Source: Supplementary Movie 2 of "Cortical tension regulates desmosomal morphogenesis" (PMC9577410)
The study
The authors use drugs that interfere with actomyosin in cultured epithelial cells and use fluorescence recovery after photobleaching (FRAP) to follow the exchange of proteins in desmosomes, the cell-cell junctions that anchor keratin filaments.

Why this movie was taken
It illustrates the FRAP measurement under two conditions. Living human HaCaT keratinocytes express DspI-GFP (desmoplakin I, a desmosomal plaque protein; white). Left: 0.5% DMSO (solvent control). Right: 0.5% DMSO with 4 µM para-nitro-blebbistatin, a myosin II inhibitor. Transfected cells at the colony edge with untransfected, unlabelled neighbours were chosen. Bright puncta at cell borders are desmosomes. Frames are sum-projections of confocal planes (7 left, 8 right; 0.65 µm steps). The first frame is 60 s before bleaching, the second directly after; later frames are 1 min apart. The printed clock counts from 1 min after bleaching (t = 0) and ends at 14 min. The box is the measured region, smaller than the bleached area; the percentage beside it is its fluorescence, with pre-bleach as 100% and t = 0 as 0%. Scale bar 5 µm.

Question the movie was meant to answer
How does DspI-GFP fluorescence in the bleached region change over time in each condition?

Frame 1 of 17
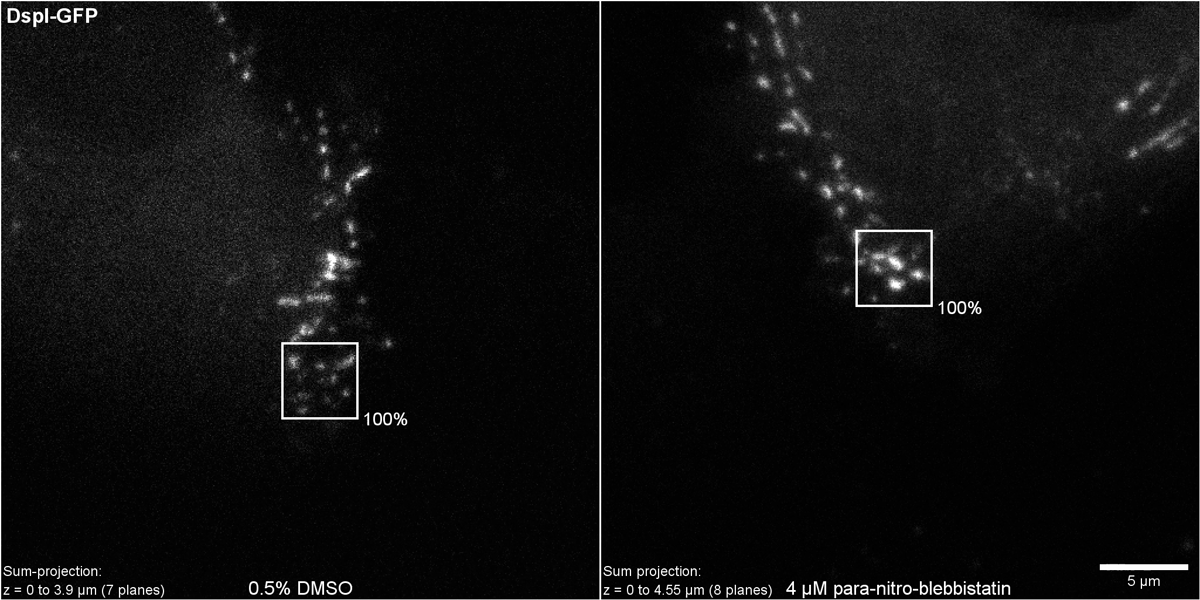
Each keratinocyte holds its neighbours through desmosomes, where cadherins (desmogleins and desmocollins) bridge the gap between the cells and a plaque inside each cell ties them to keratin. Desmoplakin is the plaque's link: from other work, its one end binds plakoglobin and plakophilins and its other end binds keratin filaments. Because the neighbours are unlabelled, each DspI-GFP punctum should report only the expressing cell's half of a desmosome, and any refilling must come from that cell.

Before bleaching, both cells already have assembled desmosomes: discrete puncta and short streaks line their borders, standing out from a faint, diffuse cytoplasmic haze that probably includes soluble desmoplakin. The myosin-inhibited cell keeps bright puncta too, so blocking myosin II has not dismantled its junctions. The brightness difference between the two boxed clusters may simply reflect expression level or desmosome size, so each region is set to its own 100%.

Bleaching will destroy GFP fluorescence without removing the protein. Recovery then requires bleached desmoplakin to leave and fluorescent molecules to arrive, or new plaque to form, so it measures how stably desmoplakin is held. Comparing the cells asks whether actomyosin pulling, which could act on desmosomes through the cortex or keratin, alters that exchange.

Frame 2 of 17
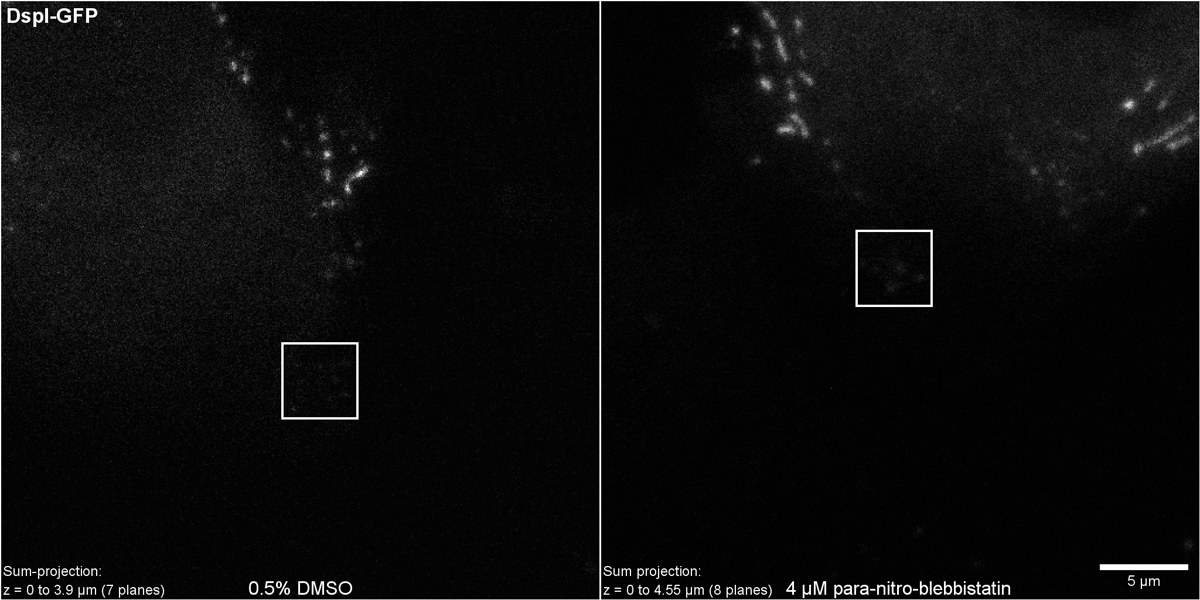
The bleach has erased most of the GFP signal from a stretch of each cell's border, but the desmosomes themselves are probably intact. In the myosin-inhibited cell, the faint remaining spots lie where the brightest puncta were, as expected if the plaques stayed in place and kept their now mostly dark desmoplakin. The control cell's boxed cluster has likewise faded to barely visible spots.

Desmosomes just beyond the boxes also went dark in both cells, so the bleached patch includes neighbouring plaques that can supply little fluorescent protein. Farther along each border, puncta still shine. The diffuse haze, however, dimmed in a gradient that reaches several micrometres into the cytoplasm: it lost about half its signal near the patch, about a quarter some 6 µm away, and almost none at the farthest points. Soluble desmoplakin was therefore probably already diffusing while the bleach ran, so part of this mobile pool is spent. The remaining haze is the likeliest source of replacement desmoplakin, by diffusion and then binding to the plaque.

The residual signal probably reflects incomplete bleaching, although very fast exchange during the bleach cannot be excluded. No difference in exchange between the conditions can be read yet; this sets the starting point.

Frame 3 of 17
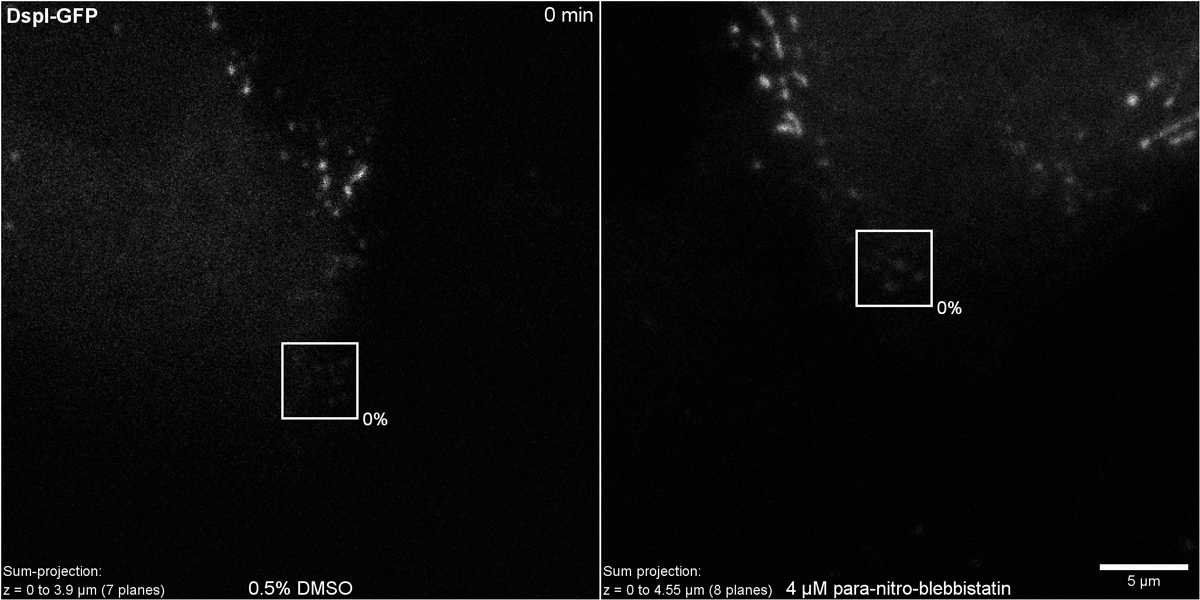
Soluble desmoplakin has probably spread back into the bleached edge of both cells within this first minute. The diffuse cytoplasmic haze now reaches farther toward each box, most clearly in the myosin-inhibited cell, where it had ended in a dark zone. Diffusion of unbound protein over a few micrometres fits this speed, and it supports the earlier idea that the cytoplasm holds a mobile supply.

The desmosomes themselves have gained little. Faint spots in the myosin-inhibited cell's box keep the same arrangement and are only marginally clearer, as are those in the control, so they could mark early binding to existing plaques or just the haze added around them. Bleached puncta along the border toward the myosin-inhibited cell's bright cluster are also slightly easier to see.

Because 0% is set here, this early refilling, about a tenth of the lost signal in each box, is left out. The haze beside the boxes is still only about 80% (control) and 70% (inhibited) of its starting level, so its further return can add to the later percentages along with slower exchange at plaques. Both cells refill early, so no clear effect of myosin inhibition shows yet.

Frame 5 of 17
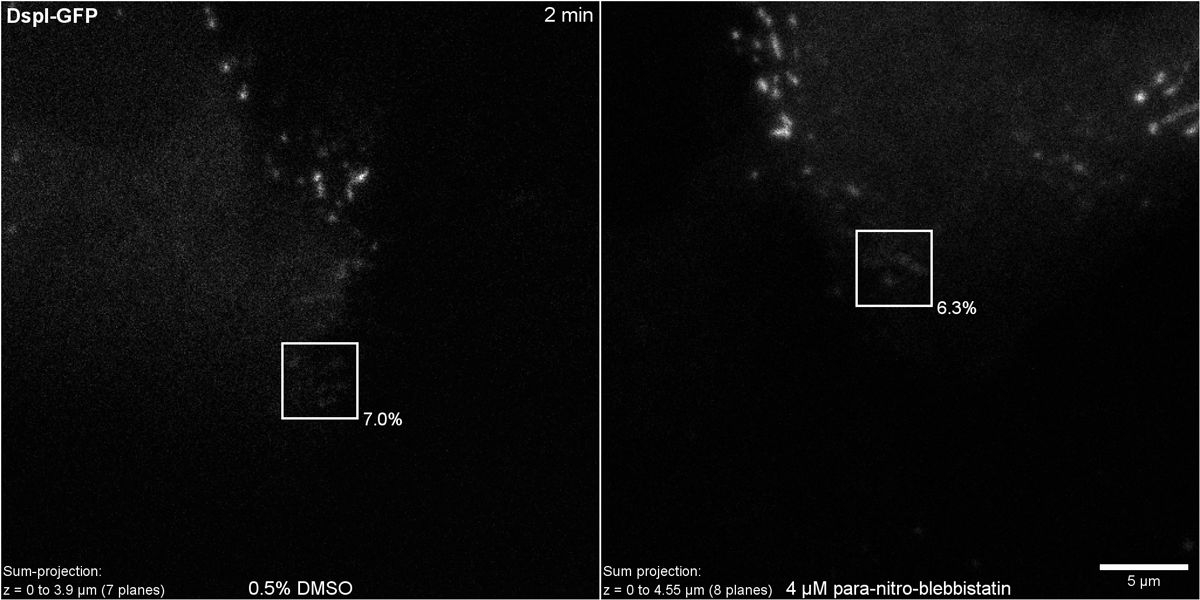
Most of the desmoplakin in these plaques is staying put while a small fraction is replaced. Two minutes on, the control region has regained 7.0% and the myosin-inhibited one 6.3%. The control got there within the first minute (7.1%) and then held level, while the inhibited cell rose more steadily through 3.6%. With signals this dim, those differing paths could be noise, so no effect of myosin inhibition can be claimed.

The likeliest route is soluble DspI-GFP taking vacated binding sites in existing plaques. Part of the gain is probably haze, because the dimmest parts of both boxes brightened as well as the spots.

The desmosomes are not fixed in place. In the inhibited cell, the faint boxed puncta have shifted slightly and partly line up as a short streak, bleached puncta nearer its bright cluster have rearranged, and dim plaques on its far border slid about 0.7 µm. Bright control puncta also moved by about 0.6 µm. Whole plaques can evidently move with the cell edge while most of their desmoplakin remains unexchanged, and partial myosin inhibition has not stopped that movement.

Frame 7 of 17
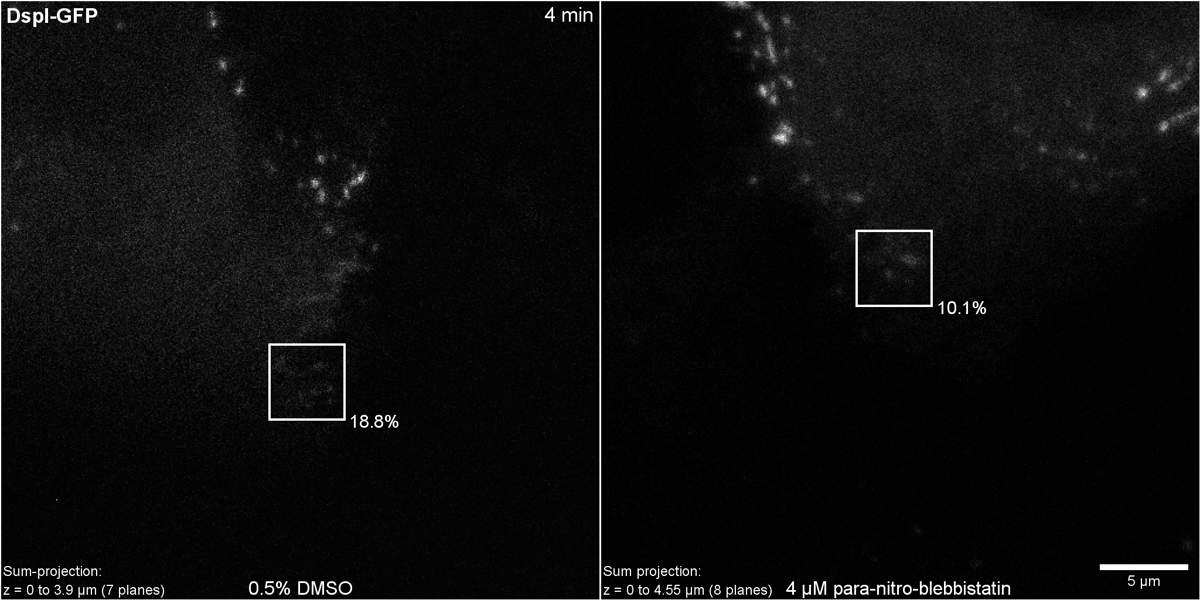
The control region has now gained more fluorescence than the inhibited one, though faster exchange at its plaques is only one explanation. Control fluorescence climbed from 7.0% through 12.4% to 18.8%, while the myosin-inhibited region reached 9.6% and then nearly levelled at 10.1%. This is the first clear gap between the cells, although both keep over 80% of the signal unrecovered. If myosin II pulls on plaques through the cortex or keratin, that tension could speed desmoplakin release and open sites for fluorescent molecules.

The control's boxed puncta remain faint, however, and do not stand out from the haze clearly more than before. Its cluster also moved about 0.7 µm toward the cell interior, and the tracking box with it, farther than the bright desmosomes along the same border. Local retraction by actomyosin would fit. This brings brighter cytoplasm into the measured region and could account for around 5 of the control's 12 points.

The inhibited cell's boxed cluster hardly moved, but dim plaques on its far border slid about 0.5 µm and its bright cluster about 0.4 µm. Its plaques are therefore not immobilised, which argues against explaining a smaller recovery simply by reduced movement.

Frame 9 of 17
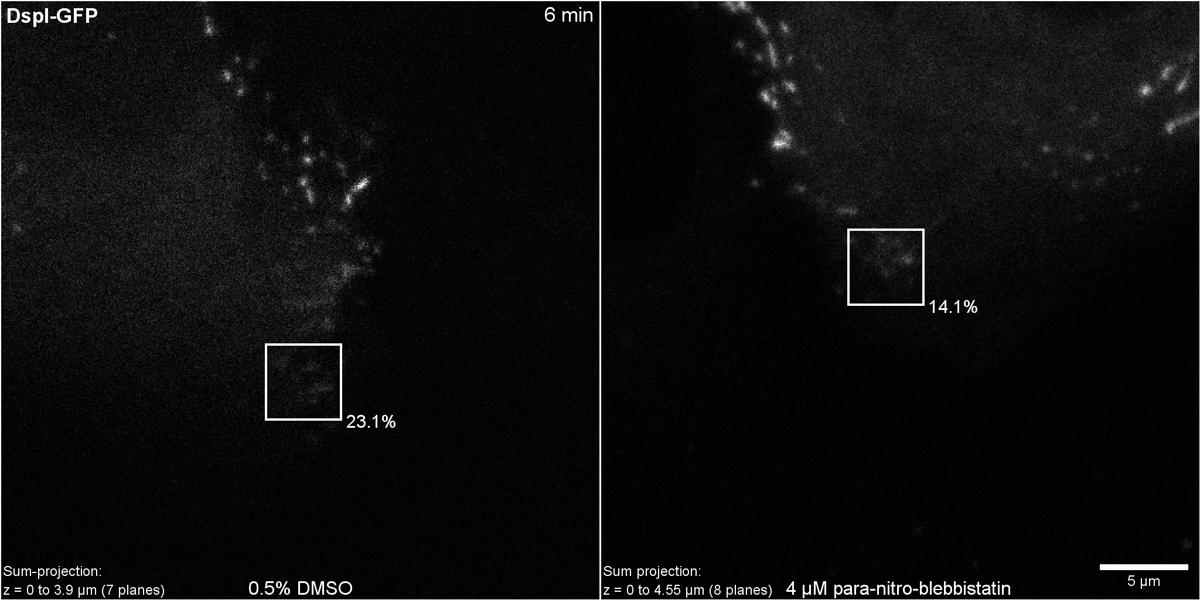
Both regions keep regaining desmoplakin signal slowly, and over these two minutes they gained almost equally: the control rose from 18.8% to 23.1% and the myosin-inhibited region from 10.1% to 14.1%. The gap opened earlier and has since held at about 9 points, so this interval does not itself support a slower exchange rate under inhibition. The control also dipped to 17.5% midway; plaques are unlikely to lose and regain desmoplakin so quickly. A bright control streak beyond the bleached patch, which needs no recovery, dimmed at the same moment and then brightened by nearly half while the haze barely changed. Plaques moving in height or focus therefore probably add to these swings.

The inhibited cell's boxed spots are more numerous and one stands out, consistent with fluorescent desmoplakin binding existing plaques, though haze around them may add to the gain.

Desmosomes still move in the inhibited cell. A nearby plaque slid about 1 µm along the border toward the boxed cluster, and the bright cluster followed by about 0.4 µm. The boxed spots themselves moved only 0.2–0.3 µm, little more than the control's, so equal gains here came with similarly small movements of the measured plaques.

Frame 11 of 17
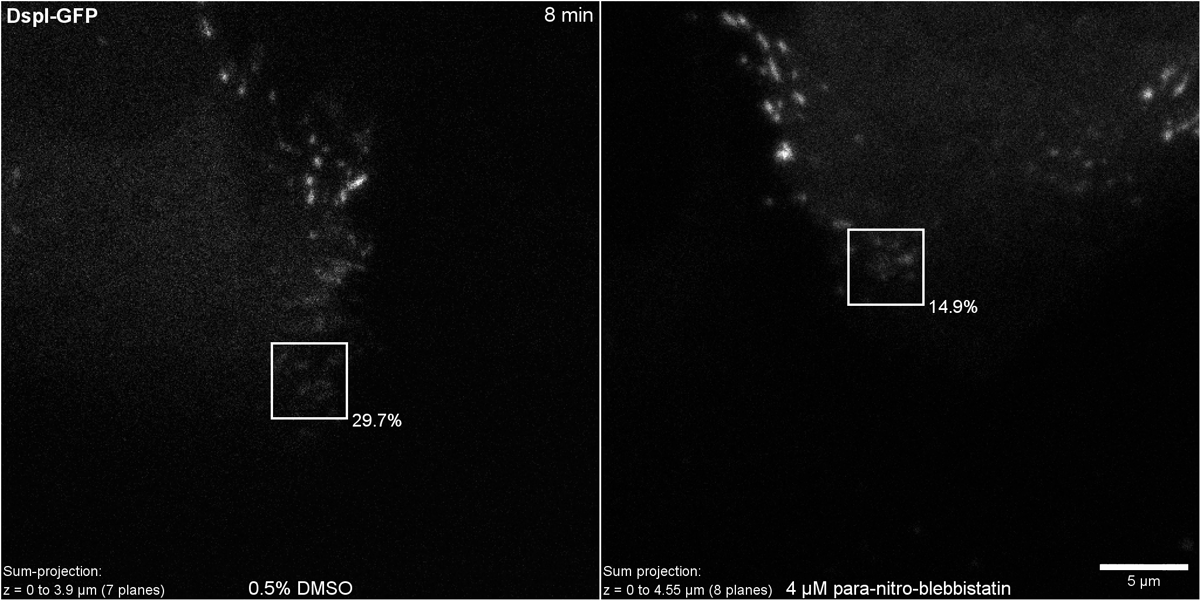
The control region has again pulled ahead. It rose from 23.1% through 27.8% to 29.7%, while the myosin-inhibited one went from 14.1% to 15.9% and back to 14.9%, a net gain within the noise. The gap is now about 15 points, with the control at twice the inhibited recovery, as expected if desmoplakin is held longer when myosin II is blocked. Some caution is needed, because a control streak that was never bleached also brightened by about a fifth, so better focus on control plaques may contribute.

The control's boxed spots, and bleached streaks between them and the bright desmosomes, have become somewhat clearer, which suggests binding to plaques and not only haze. The control region also shifted about 0.3 µm back toward its neighbour, away from the brighter cytoplasm, which should lower its reading.

Reduced movement still does not explain the difference. In the inhibited cell, the bright cluster and the dim plaques beside it slid about 0.5–0.9 µm along the border toward the boxed spots, which stayed put. Residual myosin activity, actin-driven edge movement or the neighbouring cell could drive this. Myosin tension may therefore affect molecular turnover more than plaque displacement, but this is one cell per condition.

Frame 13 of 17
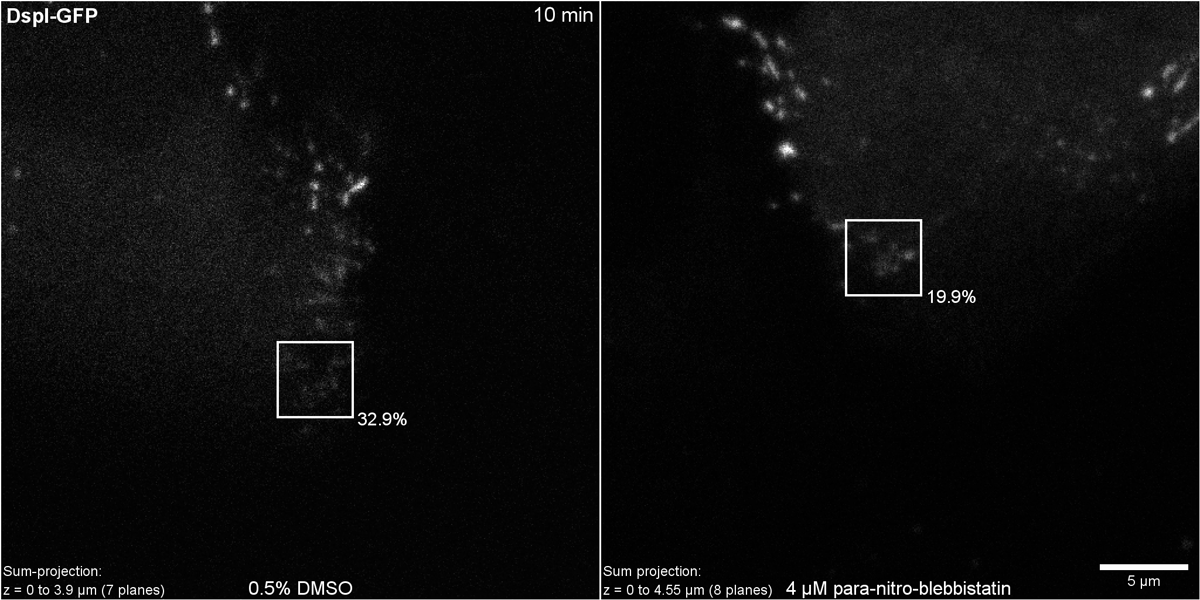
Both cells keep replacing desmoplakin slowly, and the inhibited one narrowed the gap. The control region rose from 29.7% through 32.1% to 32.9%, while the myosin-inhibited one went from 14.9% through 16.0% to 19.9%, leaving about 13 points between them. Blocking myosin II may therefore slow exchange here, but does not stop it.

Most of the inhibited gain came in the last minute and is probably not all binding. The boxed spots are somewhat clearer, consistent with fluorescent desmoplakin joining existing plaques. But the measured region also moved about 0.6 µm toward the cell interior, while the plaques within it moved only 0.2–0.3 µm, so it may now include more cytoplasmic haze. The control region moved about 0.3 µm toward its neighbour, which could do the opposite.

The control's smaller last-minute gain could mean that its readily exchanged desmoplakin is running out, but one minute cannot show a plateau. Far along the control border, bright desmosomes slid about 0.9 µm together, but no bright desmosome entered either measured region, so the recovery here needs no whole-plaque arrival.

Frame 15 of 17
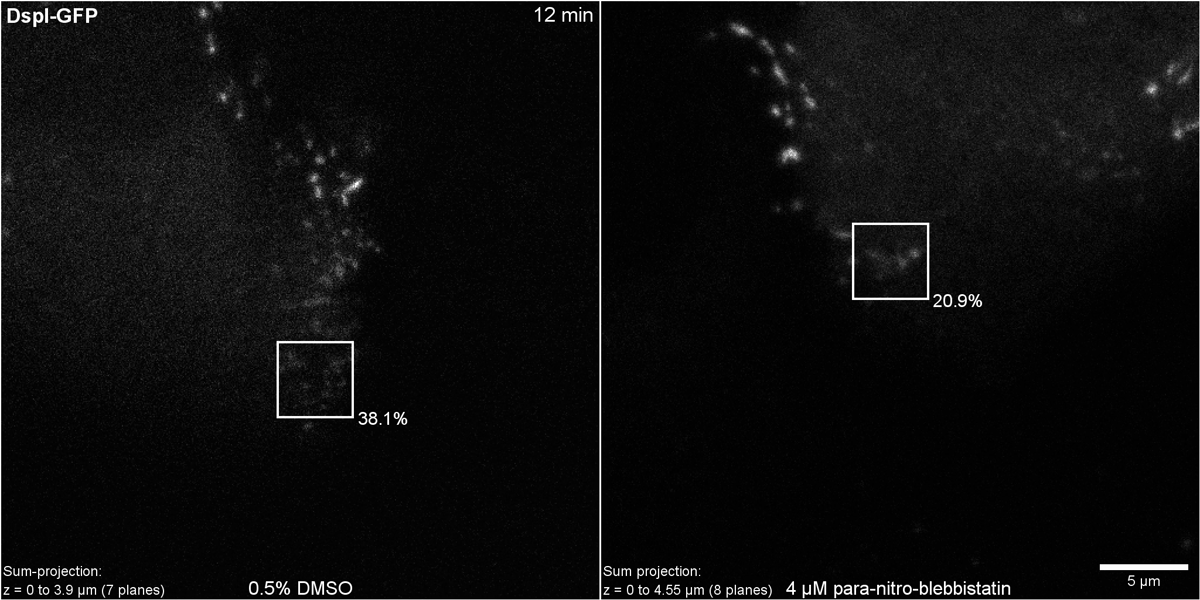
The control plaques keep exchanging desmoplakin, while exchange in the myosin-inhibited ones is barely detectable over these two minutes. The control region jumped from 32.9% to 37.8%, then held at 38.1%. That rise argues against my suggestion that its exchangeable desmoplakin was running out. The region did not move, so a shift toward brighter cytoplasm cannot explain the gain, and slightly clearer spots in and just beyond it fit binding to plaques.

The inhibited region went from 19.9% to 20.9% and stayed there, widening the gap to about 17 points. Its previous jump has not reversed, so at least it was not a one-frame fluctuation.

Inhibited plaques still move and rearrange: the boxed spots shifted about 0.3 µm, roughly with their region, and drew into a bent streak. The bright cluster took an arch shape without spreading; it now covers only about half the area it had at t = 0, so its desmosomes are packing together and may be fusing, as HaCaT desmosomes do while they mature (PMC7010626). Such remodelling with so little recovery again suggests that plaque movement and desmoplakin exchange can be uncoupled, at least in this cell.

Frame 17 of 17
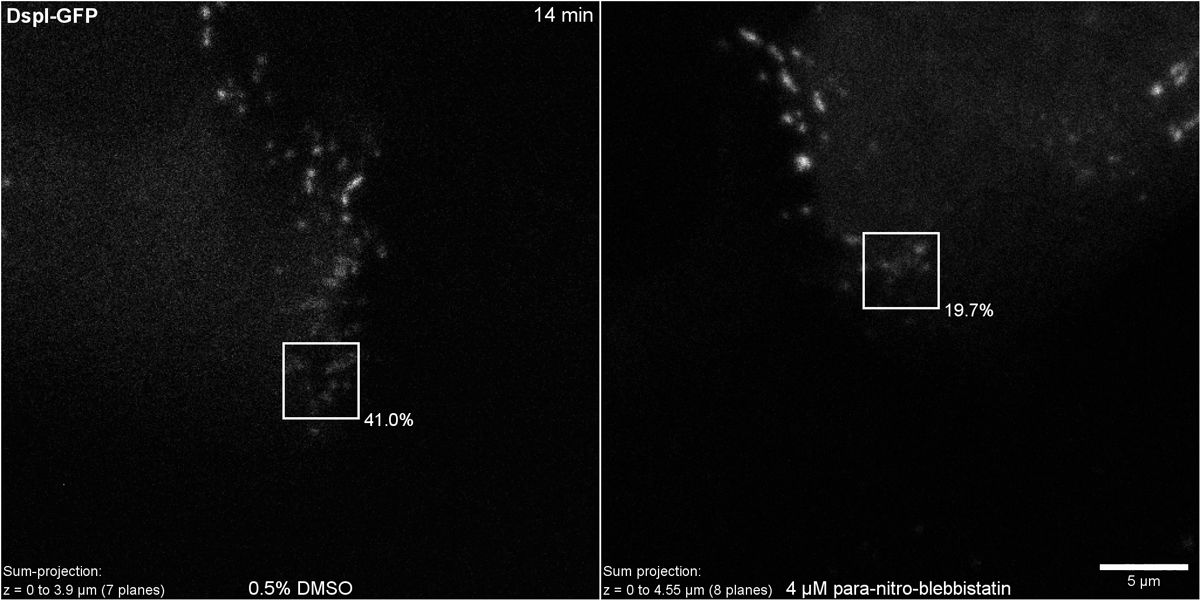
The myosin-inhibited plaques have stopped gaining desmoplakin measurably, while the control region ends at about twice their recovery. The inhibited region slipped from 20.9% to 19.7%, leaving it near 20% since 10 minutes. The control rose from 38.1% to 43.2%, then read 41.0%; that fall is probably noise. Control spots became clearer still, although never-bleached control desmosomes dimmed slightly, so better focus does not explain this gain. Most of the signal in both regions has not returned after 14 minutes. Myosin inhibition could slow desmoplakin release or shrink the exchangeable pool; these short, noisy curves cannot separate the two.

The inhibited cell's desmosomes nevertheless moved more. Its measured region and the bright border beside it shifted by about 0.6–0.9 µm, while puncta on the far border moved little, so stage drift alone does not explain it. The brightest boxed spot moved only about 0.4 µm and in another direction, so the region now takes in less bright cytoplasm, which may explain its slip. The boxed streak broke into spots, and the arch-shaped cluster became compact.

These two cells fit a model in which actomyosin tension promotes desmoplakin turnover without being needed for plaque movement, but one cell per condition cannot establish it. Plaque age could do the same: in untreated HaCaT cells, DspI recovery at 18 minutes fell from 34% to 20% between days 4 and 6 of culture (PMC7010626).

